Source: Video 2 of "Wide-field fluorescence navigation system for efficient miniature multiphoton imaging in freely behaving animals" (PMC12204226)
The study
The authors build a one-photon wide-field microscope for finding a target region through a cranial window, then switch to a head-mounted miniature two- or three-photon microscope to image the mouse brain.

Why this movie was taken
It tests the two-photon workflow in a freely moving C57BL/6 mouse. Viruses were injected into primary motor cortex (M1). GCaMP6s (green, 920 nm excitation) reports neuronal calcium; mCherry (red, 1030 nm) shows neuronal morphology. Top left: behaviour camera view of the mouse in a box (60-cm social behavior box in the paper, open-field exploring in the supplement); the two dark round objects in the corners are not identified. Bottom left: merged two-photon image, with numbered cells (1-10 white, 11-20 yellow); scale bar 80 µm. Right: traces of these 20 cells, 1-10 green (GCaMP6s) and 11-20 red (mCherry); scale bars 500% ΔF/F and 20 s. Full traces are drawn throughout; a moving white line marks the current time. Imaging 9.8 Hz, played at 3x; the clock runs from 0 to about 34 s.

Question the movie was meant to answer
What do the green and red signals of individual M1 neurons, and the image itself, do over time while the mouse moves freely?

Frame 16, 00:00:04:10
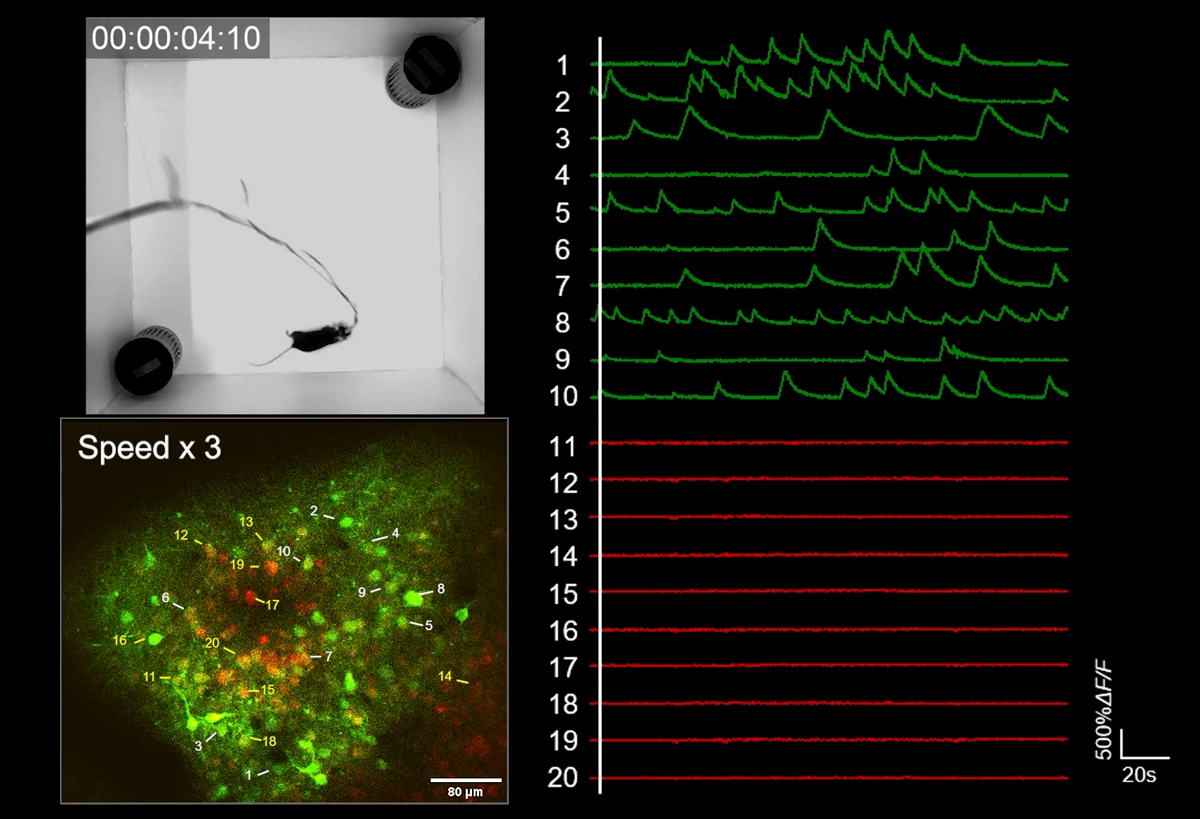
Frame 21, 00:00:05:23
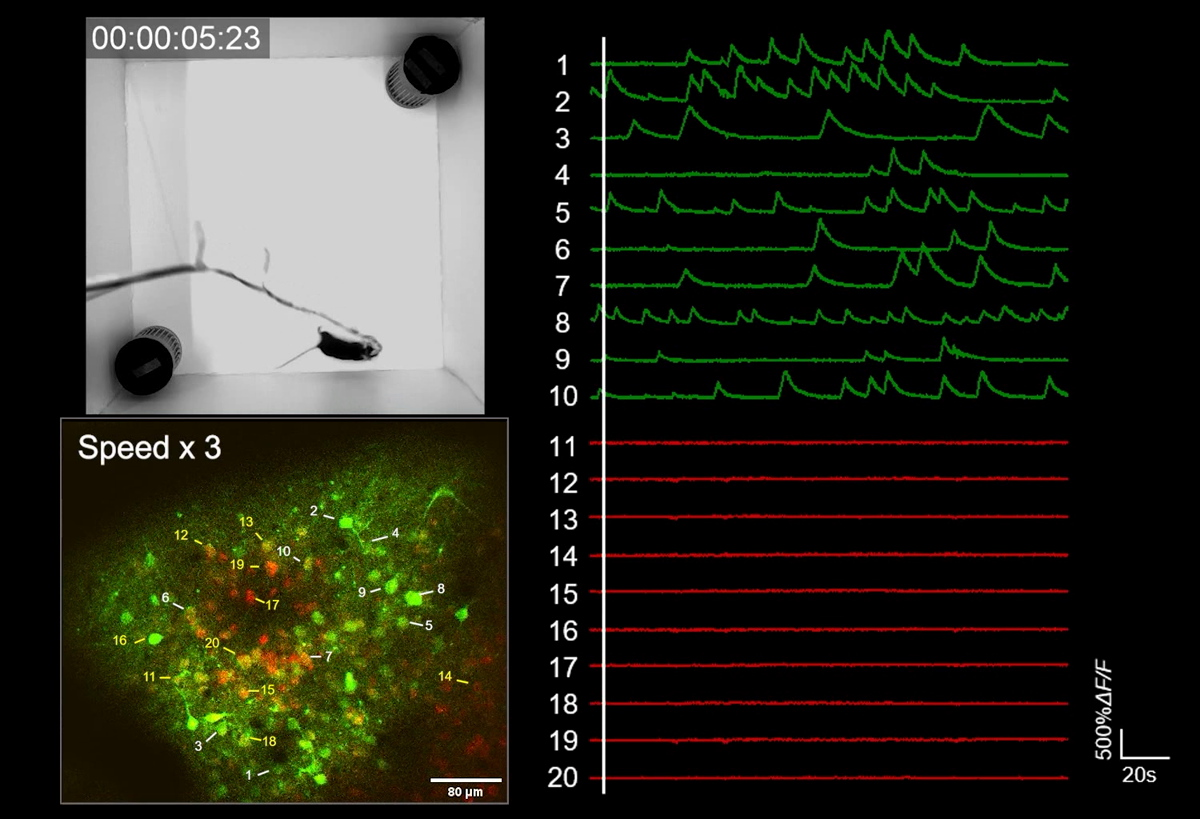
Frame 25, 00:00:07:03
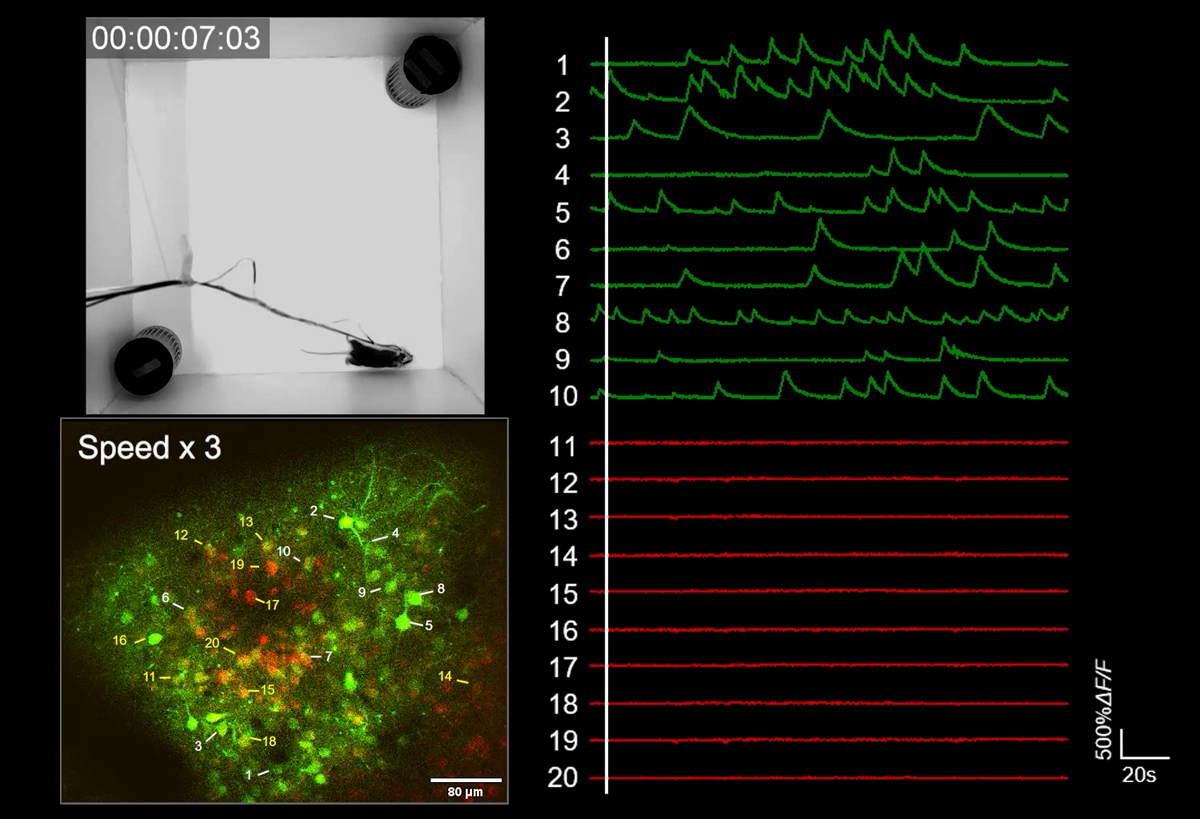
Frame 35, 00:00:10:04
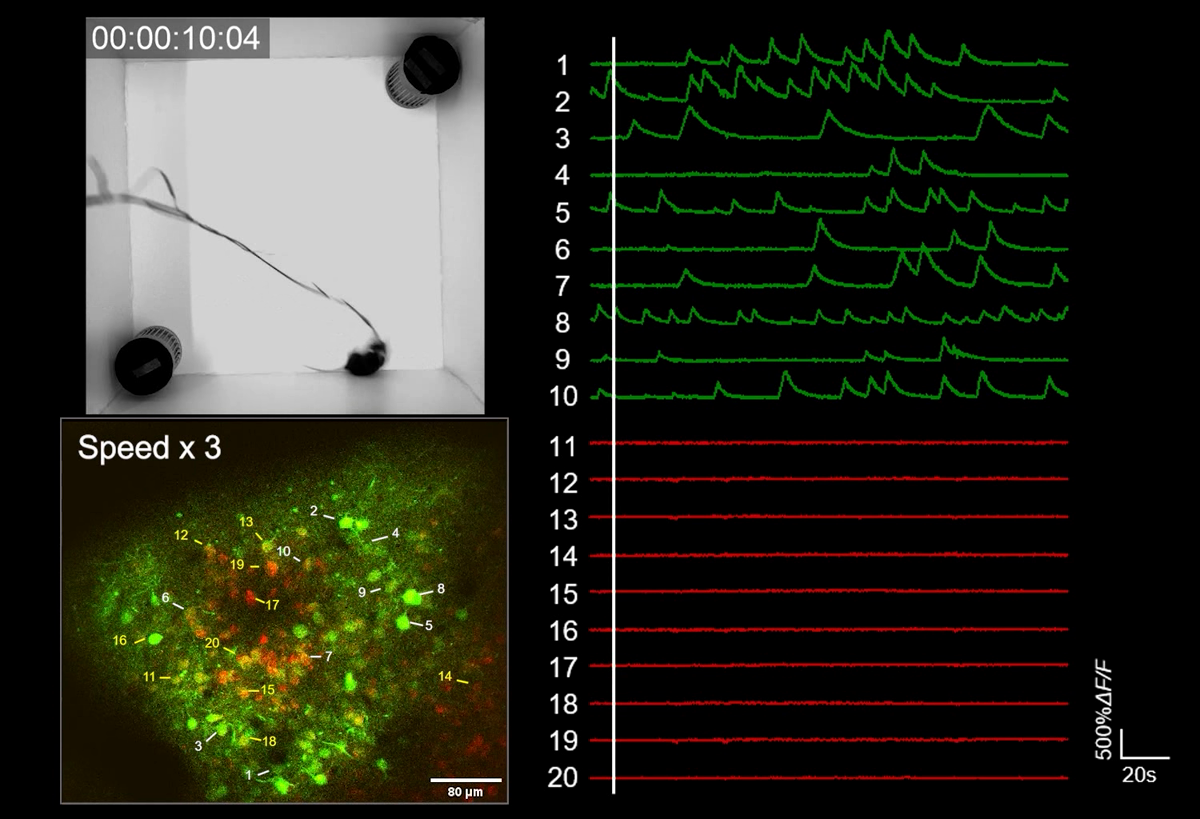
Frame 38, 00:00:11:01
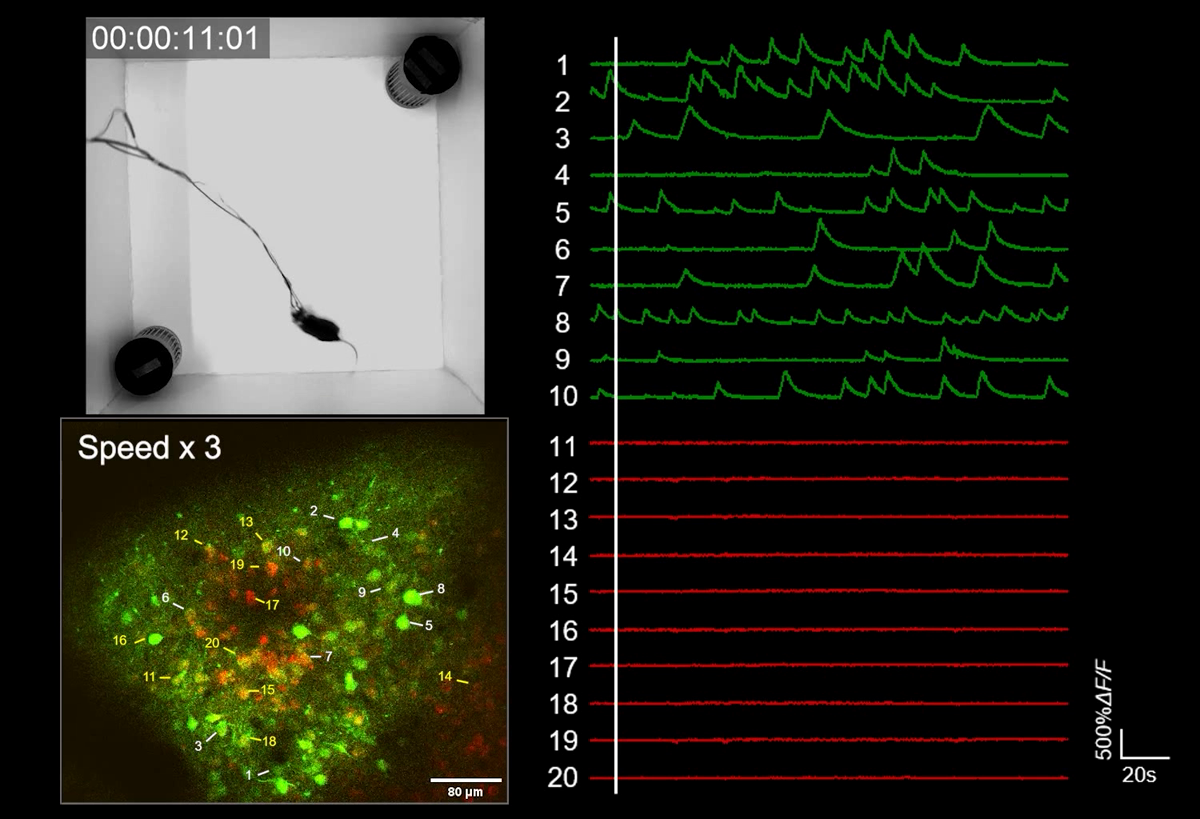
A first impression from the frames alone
The neuron beyond cells 5 and 8 and the curved process beyond cell 4 light up in the same three bouts. Seen in frames: the edge neuron is bright at about 4.5-6 s, again around 15.5-16.5 s and near 30.5 s. The curved process is visible near 6, 15.5 and 30.5 s. The notes followed the two structures separately and assigned the process to an unseen out-of-plane parent. Inference: this soma could be the parent, with the link leaving the focal plane, since the separation of very roughly 100 µm by the scale bar is within the reach of a cortical dendrite. The two could also belong to different neurons with shared input. One bout argues against strict coupling: near 12 s the neuron fires without a clear curved process, and a differently shaped branched process appears there about 1-2 s later. If they are one cell, that would mean branch- or event-dependent spread of spikes into the dendrite.

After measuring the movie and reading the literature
Edge neuron and curved branch fire at different times
A bright nerve-cell body and a curved nerve branch in a moving mouse's motor cortex looked as if they flashed together three times, but frame by frame they start within half a second of each other only once in three events, so they are probably parts of different cells, although no depth scan exists to prove it.

The question was whether an unnumbered neuron at the edge of the labelled patch and a curved process about 140 µm away are one cell, because they seemed to light up in the same three bouts. No z-stack or full-length trace is available, so parentage cannot be proved either way. What can be tested is timing, and it does not match.

Both structures are real and appear, unnumbered, in Fig. 6g. The soma has three calcium rises, at 4.40, 11.60 and 29.24 s; the process has three, at 5.77, 15.25 and 29.78 s. One of three starts within 0.6 s (P=0.27 under shifts). The still frames misled because GCaMP6s decays over seconds: at 5.8 and 15.3 s the soma is still bright but dimming (113, 112, 105 across the 15.3 s onset), and it is not saturated. At 11.6 s the soma fires fully while the apex and left arm stay flat.

The same measurement detects true coupling. A dendrite stub attached to the edge soma follows it three times in three; with decay removed their correlation is 0.82, and 0.80 without the last event. For soma and process it is about 0.2 (P about 0.1), and 0.02 without the last event.

Some measurements lean the other way. The raw correlation, 0.43, beats all 100 shifts, and the edge soma ranks 8th of 137 active spots. Only 11 of 107 spots share any onset with the process. I first ascribed the 29 s match to a population burst, but that burst runs from about 26 to 28.8 s and just 1 of 169 other onsets falls at 28.8-30.2 s. This match remains unexplained and could be chance, shared drive or, less likely, one cell.

A process event without a somatic rise is the strongest evidence against one cell. In layer 5 neurons of visual cortex traced by z-stack, almost all tuft events were visible in the soma, while about 40% of somatic events faded before the tuft (PMC6974354). The area and layer differ, and independent apical hemi-trees are reported (cited in PMC13537764), so the comparison is indirect.

The 12 s bout has a plainer account: most of the differently shaped process seen then rises from another soma, at (423,535), and follows it near 12, 20 and 28 s. That soma shares none of three onsets with the curve. No active spot in the plane shares all three, so an out-of-plane parent is likely, by inference.

Drift is at most 0.05 pixel and red-dominant cells are steady. The other freely moving movie resolves no dendrites. Within this one pair and three events each, the same-cell link is not supported.

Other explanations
1. Same neuron, with branch- or event-dependent coupling (about 5%). For: one shared onset (1 of 3) at a time when almost nothing else starts; soma leads in pairs 1 and 3; separation about 140 µm by the movie bar (123 px at 70 px per 80 µm) is within dendritic reach; loss of somatic events in distal dendrites is known. Against: the 15.25 s process event has no soma rise and the 5.77 s one starts 1.37 s late; near-equal soma events (123, 132, 142) are followed within 1 s by 0, 0 and 122.
2. Different neurons with specific shared input (about 7%; one version of 'different neurons', additional to the 88% for no specific link). For: the 29 s match, and the high rank in raw correlation (8th of 137). Against: decay-removed r is 0.01-0.02 without that event.
3. The soma at (423,535) as parent of the curve (<3%, within the first explanation). For: the left arm ends close to it. Against: 0 of 3 onsets shared (12.0, 19.2, 27.0 s), r=0.00 with the apex. The differently shaped process seen near 12 s rises from this soma and follows it at about 12, 20 and 28 s (3 of 3 by eye on the trace; the automatic detector did not call these weak events). A further thin neurite at the top peaks near 13.8 s, overlaps the right arm (r=0.89) and is unassigned.
4. Focus or motion artefact (<1%). Against: stable registration and red-dominant cells.

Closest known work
PMC6974354 (opened): GCaMP6s in soma, trunk and tuft of V1 layer 5 neurons in awake mice. Same: soma and dendrite calcium compared, with about 40% of somatic events lost in the tuft. Differs: parentage traced by z-stack; almost all tuft events were visible in the soma, unlike the soma-less process event here. Left as new: nothing established, since parentage here is unknown.
PMC13537764 (opened in part): tuft dendrites and somata of frontal layer 5 neurons encode different task signals; it notes, citing Otor et al. 2022, that early-branching apical hemi-trees can be highly independent. This leaves room for rival 1.
PMC5686812 (not opened; abstract opening): soma and dendrite imaging in layer 2/3 M1.
PMC12318034 (not opened; abstract opening): miniature two-photon microscope resolving dendritic transients.

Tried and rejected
Raw correlation with circular shifts looked significant (0 of 100); removing the slow decay gave P=0.09-0.12, and near zero without the last event. Attributing the 29 s match to the population burst was tried and dropped: only 1 of 169 other onsets falls at 28.8-30.2 s. Searched the field for a soma following the process: 0 of 107 spots with onsets share all three, 0 share two within 0.65 s and 1 within 1.0 s; best onset match 0.62 at (279,709), best raw r=0.67 at (193,740). The small 14-15 level 'events' at 5.5 s are the start of the 5.77 s event cut by the window. The 200 s traces are printed only for numbered cells.

